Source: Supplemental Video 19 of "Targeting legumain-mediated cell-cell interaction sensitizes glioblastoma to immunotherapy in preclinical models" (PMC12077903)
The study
The authors ask whether legumain (LGMN), a protease made by tumour-associated macrophages, influences macrophages and glioblastoma cells, using cultured cells, mouse tumours and patient single-cell RNA data.

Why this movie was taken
It belongs to a set of four (Videos 16-19) used to measure the movement speed of mouse Raw264.7 macrophages given LGMN recombinant protein with or without the STAT3 inhibitor WP1066 or the GSK3β inhibitor AR-A014418. The arm in each video is not stated; from the order in the text, this one is probably LGMN plus AR-A014418, but that is unsure. Cells were in a 96-well plate in an Incucyte live imager, one image every 15 min over 24 h; the file has 91 frames. It is a single grey transmitted-light panel with no fluorescent marker described. Coloured circles and lines are an overlay from the tracking software TrackMate: detected objects and their reconstructed tracks. The colour code is not explained. No clock or scale bar is visible.

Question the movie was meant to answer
How do the macrophages move under this treatment, and how fast?

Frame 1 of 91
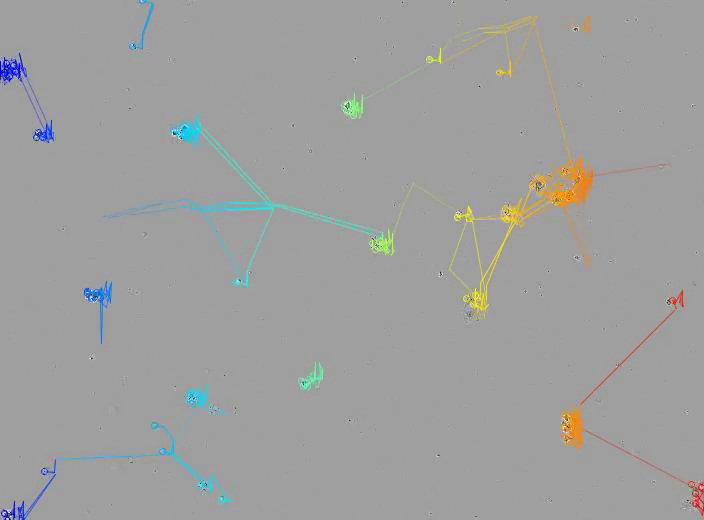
Raw264.7 cells, a mouse macrophage-like line, normally crawl by pushing out actin-rich protrusions, gripping the substrate through integrins and retracting the rear. They also tend to divide into loose clumps. Legumain is an asparaginyl endopeptidase that works mainly in lysosomes but can be secreted, so adding recombinant protein tests whether it acts on macrophages from outside. STAT3 regulates transcription, while GSK3β influences microtubules, adhesion turnover and transcription. If AR-A014418 is indeed the inhibitor here, the arm asks whether the response to legumain needs GSK3β activity; the movie alone cannot show that.

At the start the macrophages are sparse, sitting as small clumps and a few singles on mostly bare substrate. They look compact and rounded, with no broad lamellipodia resolvable, which would fit recent plating or limited spreading, though the magnification is low.

No movement can be seen yet, but TrackMate already draws whole tracks. Most are tight tangles beside the cells, suggesting they stay local, and their similar jagged shape and shared sideways offset hint at image shift inflating apparent speed. The long straight segments joining separate clumps are probably linking errors or brief false detections, since a crawling macrophage would rarely cross such distances in 15 minutes.

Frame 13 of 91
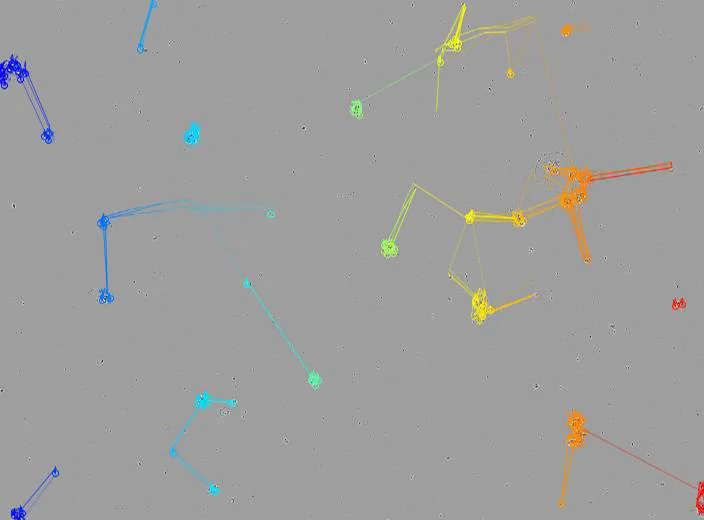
Over these roughly three hours the macrophages mostly stay where they settled: the clumps keep their positions relative to one another and to isolated neighbours, with no clear directed crawling. Weak migration in compact cells probably reflects limited spreading and cell-cell contact. Without an untreated arm it cannot be assigned to legumain or an inhibitor.

The clearest change is at the edge of the largest clump, where one rounded cell pushes out a broad, thin lamella within about the first half hour. Its faint margin curves around the sides facing away from the clump, about two cell widths from the cell body, and shifts shape from one image to the next. This fits actin polymerisation pushing a lamella over free substrate while integrins hold it down; whether it also spreads beneath its neighbours is hidden by the tracks. The cell gains area without travelling far. Swelling of a dying cell is possible but would not readily give such a lopsided, changing margin.

Nearly all objects shift together early on, and the tangles then tighten, strengthening the case that image shift inflated early speeds. Several long links end on small specks, so they are not credible migration paths.

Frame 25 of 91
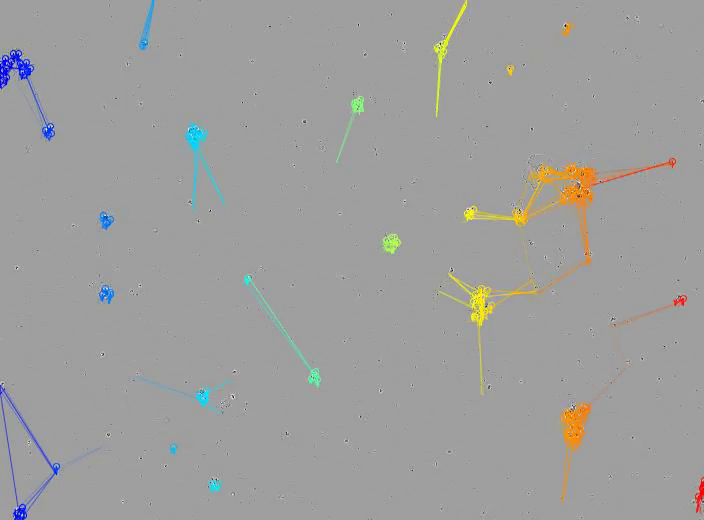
The macrophages still hold their ground over these roughly three hours, rearranging locally instead of migrating. Isolated cells and small clumps keep their relative positions, while the elongated lower-right clump broadens at one end into a wedge. Cells there are probably spreading or sliding around one another, using brief protrusions while adhesion to neighbours limits escape. Division could also widen it, but I cannot resolve a cell splitting.

The flattened cell on the largest clump persists, though its outline looks less complete and its detections now lie slightly farther from the clump's core. This suggests its lamella is being remodelled, with perhaps a small outward shift; a cell that had swollen and died would be less likely to change this way, but death is not excluded.

Several long links fade while the cells they joined stay put, and new ones end on specks, so these are still linking errors. Thin, flat cells have little contrast and may be undercounted, biasing measured speed toward rounded cells.

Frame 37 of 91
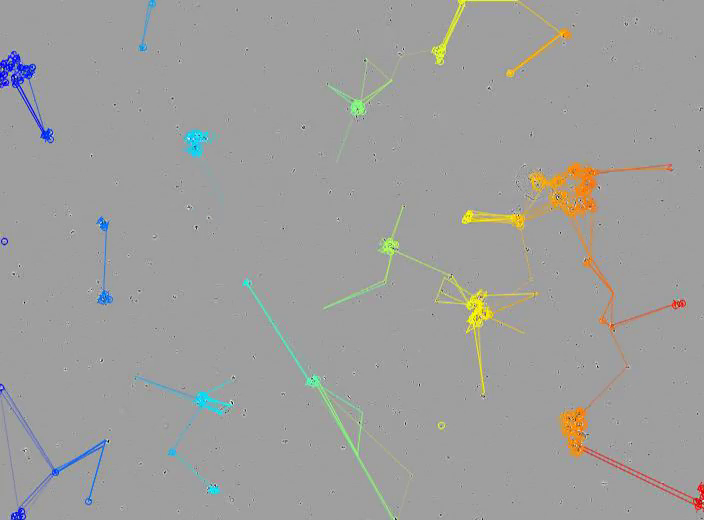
The macrophages are still reorganising within their clumps instead of dispersing. In the largest clump, cells that were packed tightly now sit farther apart with small gaps between them, a gradual change clearest late in the interval. The cells are probably extending short actin protrusions and easing past neighbours, while remaining contacts and substrate adhesions keep the group together. Division could also enlarge it, but I see no clear split.

The flattened cell at its edge is the most active. It draws its lamella in close to the cell body at about 7 h, then pushes it out again as a broad, angular fan by about 8 h, still facing away from the clump. Macrophage lamellae are known to cycle between protrusion and retraction (PMC12132572), so this argues for a living cell with working actin and adhesion, not a swollen dying one.

The lower-right clump keeps its wedge shape and size, so its earlier broadening was more than a brief flicker of the tracks.

Isolated cells and small clumps hold their relative positions apart from a slight shared drift. The two stationary groups on the left become joined again by a track without either crossing the gap, and more links run through specks. Counting these as migration would overstate speed.

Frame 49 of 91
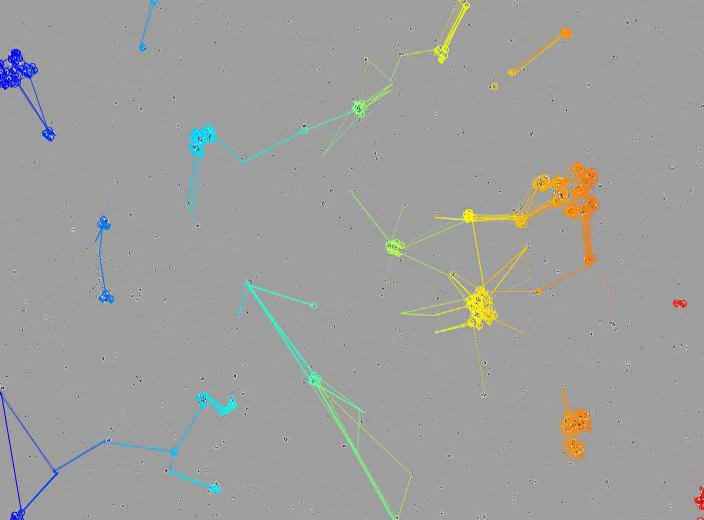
The flattened cell beside the largest clump pulls in. Its faint margin, still spread at the start of the interval, is gone one image (15 min) later, leaving a compact, high-contrast body that stays in place for the rest of the interval. Having already withdrawn and re-extended its lamella once, the cell more probably retracted again by losing substrate adhesion and contracting its actomyosin than collapsed after swelling, though the image cannot exclude death. Rounding for mitosis is possible, but no daughters are resolved over the next 2.5 hours or so, which makes it less likely.

Elsewhere, the macrophages keep loosening and reshaping their clumps. Gaps in the largest clump persist, the upper-left clump opens into two arms, and the lower-right clump splits into two lobes, whereas the central clump becomes rounder and slightly larger. Local crawling and changing contacts probably explain this, with division an unresolved contributor. The clumps still do not travel, so motility remains confined; new links between stationary groups are not migration.

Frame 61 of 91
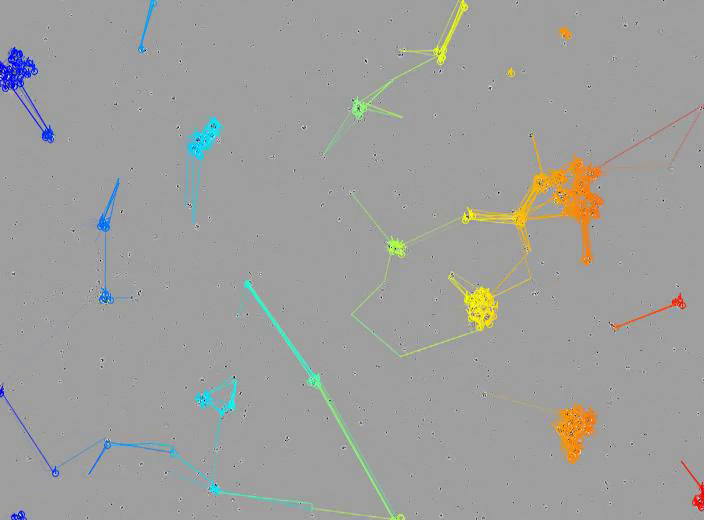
The macrophage clumps reshape in place, and some widen while others only change form. The lower-right group closes the gap between its two lobes and becomes a broad wedge late in the interval, its tracked area growing by nearly half; the largest clump grows by about a quarter. The central clump rounds up with little gain in area, and the upper-left clump turns from two short arms into one elongated cluster. Cells are probably crawling short distances around their neighbours, with contact and adhesion holding them in. The lobes' disappearance argues that the earlier splitting was reversible. The wider clumps would also fit division, plausible in a proliferating line by about 15 h, but tracked area only approximates cell area, crowded tracks hide individual cells and I cannot count daughters.

The formerly flattened cell stays compact and shows no clear respreading, so mitotic rounding looks still less likely; whether it is alive remains open.

Many spokes around the central clump fade without cells leaving, and a new detour runs through specks, so true displacement remains small.

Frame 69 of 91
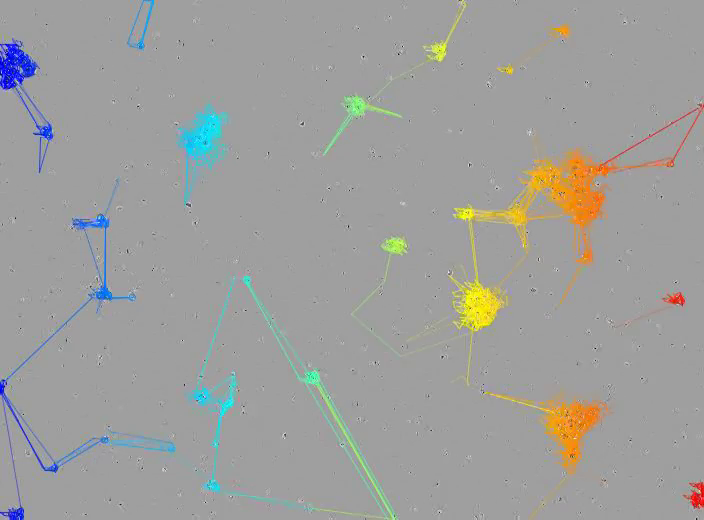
The macrophages remain mostly local residents of their clumps over these two hours: isolated cells and groups hold their spacing, and no cell can yet be followed across open substrate. Adhesion to neighbours and substrate probably still confines them, with short protrusions allowing some shuffling within clumps, though dense tracks hide individual cells.

The apparent burst of activity is unlikely to be cellular. From about an hour in, tracks fan into spiky tangles around nearly every clump and isolated cell, with a similar sideways bias. Separate macrophages have no obvious way to synchronise like this. The field itself hops once along the other axis and back but barely moves sideways, so the spikes are not steps taken in these two hours. Because the overlay drew whole tracks ahead of the cells at the start, they more probably show a coming image shift, and they say nothing about a delayed drug or legumain response. They would inflate measured speed again.

The lower-right and upper-left groups look broader, but their tracks spread there too, so how much of this is cells moving outward or dividing stays open.

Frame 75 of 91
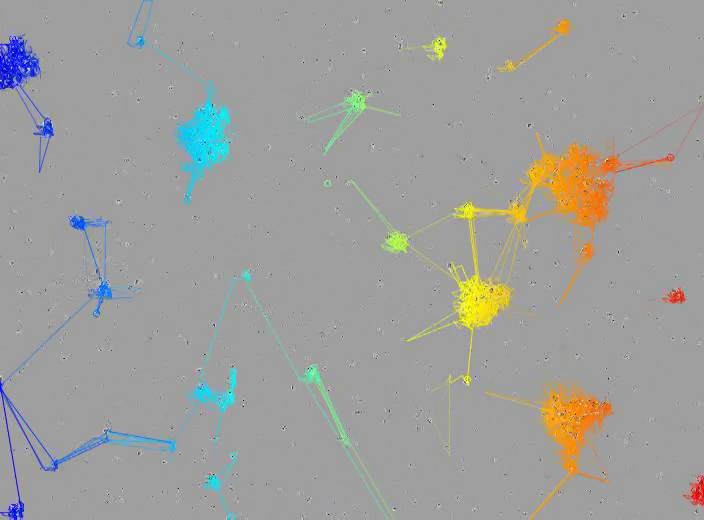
One small group of macrophages on the left does travel, breaking the general confinement. Between about 17.5 and 18.5 h it moves roughly three cell widths toward the nearer edge of the field and leaves its old site empty, while the group just below it stays put. Cells quiet for so long probably crawled by protruding on one side and releasing the rear; weak adhesion followed by passive sliding is possible.

Elsewhere isolated cells and groups keep their spacing. The whole field slips sideways over two images and returns within the next 15 min, and separate cells could not crawl back in step like that. The slip matches the sideways spikes of the recent track burst, so little of that burst was real motility. The left-hand group is different because it does not return.

The clumps widen. The lower-right and upper-left groups grow most in tracked area, and while the slip displaces the image from its tracks, cell detections can be seen spread across their flanks. The central clump broadens more modestly toward the largest clump. Cells are probably pushing out and sliding along neighbours, with division possible, but no split is resolved.

The isolated cell beside the central clump gains links to two neighbours without moving toward either. Whether legumain or GSK3β inhibition contributes cannot be judged here.

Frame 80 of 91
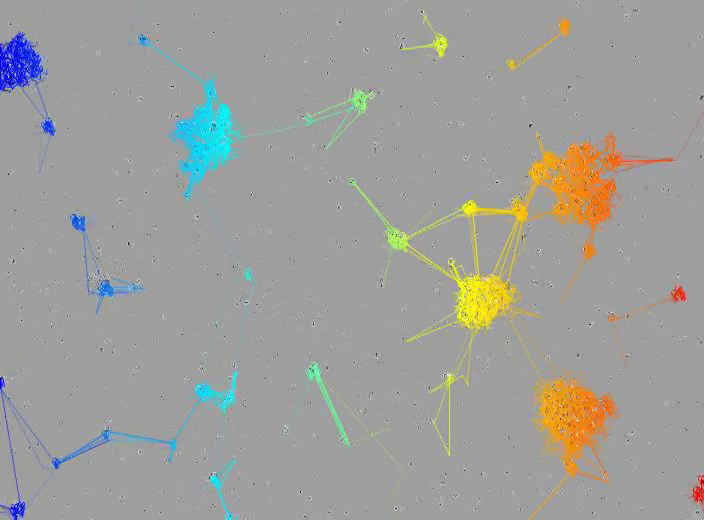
The macrophages stay in their clumps through about 20 h, and the clumps now look more like enlarging or spreading colonies than travelling groups. The central clump's broadening holds up: detections fill its flank facing the largest clump step by step and stay there. The lower-right group also loses some of its wedge shape as detections fill its flanks, and the upper-left group gains a small outlying cluster. Each of the three gains about a third in tracked area in little over an hour. The left-hand group that moved stays at its new site.

Tangles around several isolated cells have tightened, so image shift alone would not readily explain the broad clumps. Cells at the edges are probably pushing short protrusions outward and sliding along neighbours, possibly helped by division. Identity swaps among crowded cells could also widen the tangles, and no daughters can be resolved.

Small specks have gathered around the lower-left group far more densely than on open substrate. They could be fragments shed by dying cells, or particles held near the surface.

New links join the central and lower-right clumps, and the upper-left clump to a neighbour, without a cell being seen to cross; the isolated cell at far right gains a link to a speck while staying put. These again overstate migration.

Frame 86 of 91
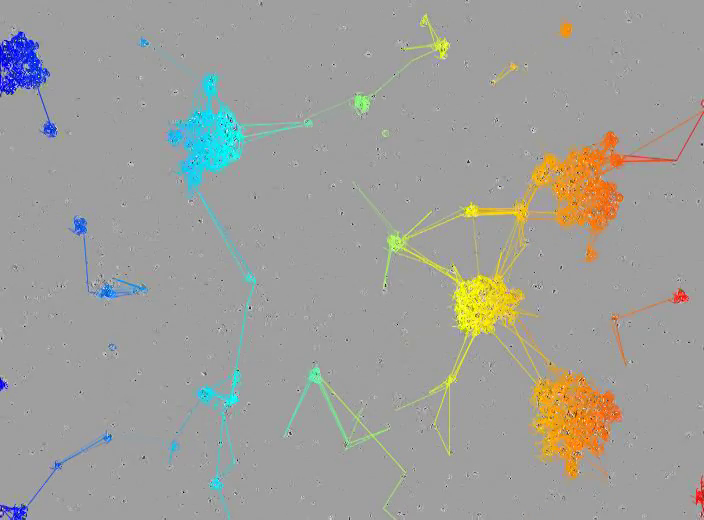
The macrophage clumps are still widening in place at about 21 h. The lower-right group changes most: detections fill its flanks and lower edge over successive frames, turning the wedge into a broad, rounded mass. The upper-left group fills out too, while the central one holds its breadth. Isolated cells keep tight tangles and share only a slight drift, so image shift alone does not explain this.

RAW264.7 cells typically double in roughly half a day or more, so division should add only about a tenth in 1.5 h. Edge cells probably also spread outward and slide over neighbours, opening the packing so the software separates more cells. A change in focus or detection could mimic part of this, and no daughters can be resolved.

Cells still do not disperse. Chains now link the upper-left clump to the group below, and links between the central and lower-right clumps strengthen without visible crossings; an upper-right pair loses its link, yet both cells stay put.

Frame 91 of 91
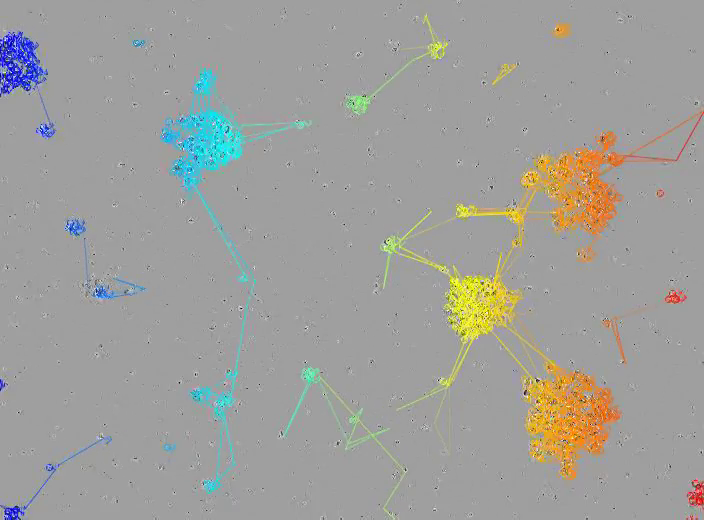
The macrophages end the recording, at about 22.5 h, as broad, stationary colonies of many closely packed cells, not as dispersing crawlers. As overlying tracks thin, separate detections and dark cell bodies become easier to see across the whole width of the lower-right and upper-left groups: the lower-right group keeps its wide, rounded form, gaining only about a tenth in tracked area, and the central clump keeps its breadth, which supports real widening over track scatter. Edge cells probably slide outward as division adds neighbours, though I still see no resolvable split. Small detections beside the central clump sit along its links without clearly travelling away from it.

The last 15 minutes bring a shared sideways slip of cells and clumps, which is image shift.

Tracks were drawn at frame 1 and thin out now, so the display probably includes upcoming positions; links and bursts can appear in it before the events they record.

Overall, motility here is local and confined, probably by adhesion, with the small left-hand group's short move the clear exception. Speed needs drift correction, link filtering and a scale, and any legumain or GSK3β effect needs identified treatment and control arms.

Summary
Raw264.7 macrophages crawl by balancing actin-driven protrusion against adhesion to substrate and neighbours. Here, most stayed local for 22.5 h. They began as compact singles and small clumps on bare substrate. One cell at the edge of the largest clump pushed out a thin lamella within the first half hour, drew it in at about 7 h, extended it again by about 8 h, then lost it within 15 min at just over 9 h and stayed compact. Until about 15 h, clumps loosened, repacked and widened slowly without travelling. From then to about 20 h, the lower-right, central and upper-left clumps widened strongly. The lower-right and upper-left groups kept widening, more slowly at the very end, when thinning tracks showed many separate detections.

The widening was probably outward spreading plus division, although no split was resolved. Most isolated cells kept their spacing. One small left-hand group moved about three cell widths relative to the group below between about 17.5 and 18.5 h, so confinement was not absolute. Shared field slips and long links between clumps were tracking or imaging effects.

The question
This movie answers partly. It shows how the macrophages move: mostly by confined shuffling and colony widening, with little dispersal. Frames 1, 37, 61, 80 and 91 show the same main groups near their starting places; frames 61-91 show the widening, and frames 70-75 the one local move.

It does not give a reliable speed. There is no scale bar, the whole field slips (early, around 17.5-18 h and in the last 15 min), and long links join stationary cells or specks. The overlay also seems to show upcoming positions. Crowding allows identity swaps. Clumps widen in the three companion videos (16-18) too, so widening is not peculiar to this treatment. Because no arm is labelled, no effect of legumain or GSK3β inhibition can be inferred.

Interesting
1. Some clumps widened manyfold while many isolated cells changed little. From 15 to 20 h the lower-right clump's tracked area roughly tripled, too fast for division alone at typical doubling times. Contact may promote spreading or survival, but tracks exaggerate area, piled-up cells may have flattened out, and without a clock a longer frame interval is not excluded. Confidence: moderate for uneven widening, low for cause. Test: nuclear and membrane labels, raw images with time stamps and different seeding densities.

2. The flattened cell withdrew its lamella, re-extended it, then lost it for good. The first cycle fits a living macrophage, since such cells protrude and retract repeatedly (PMC12132572); the final loss could be adhesion loss and contraction or, less likely, death. Confidence: moderate to high for the changes, low for the final cause. Test: LifeAct with annexin V and a viability dye.

3. Small specks became several times more numerous from the start to the end, and gathered around one lower-left group far more densely than on open substrate. They could be debris from dying cells, shed vesicles, settling protein or drug precipitate, or partly a focus change; the local crowding favours a source in, or capture by, those cells. Confidence: moderate to high that more are visible, low on identity. Test: cell-free wells with each additive, plus death and membrane dyes.

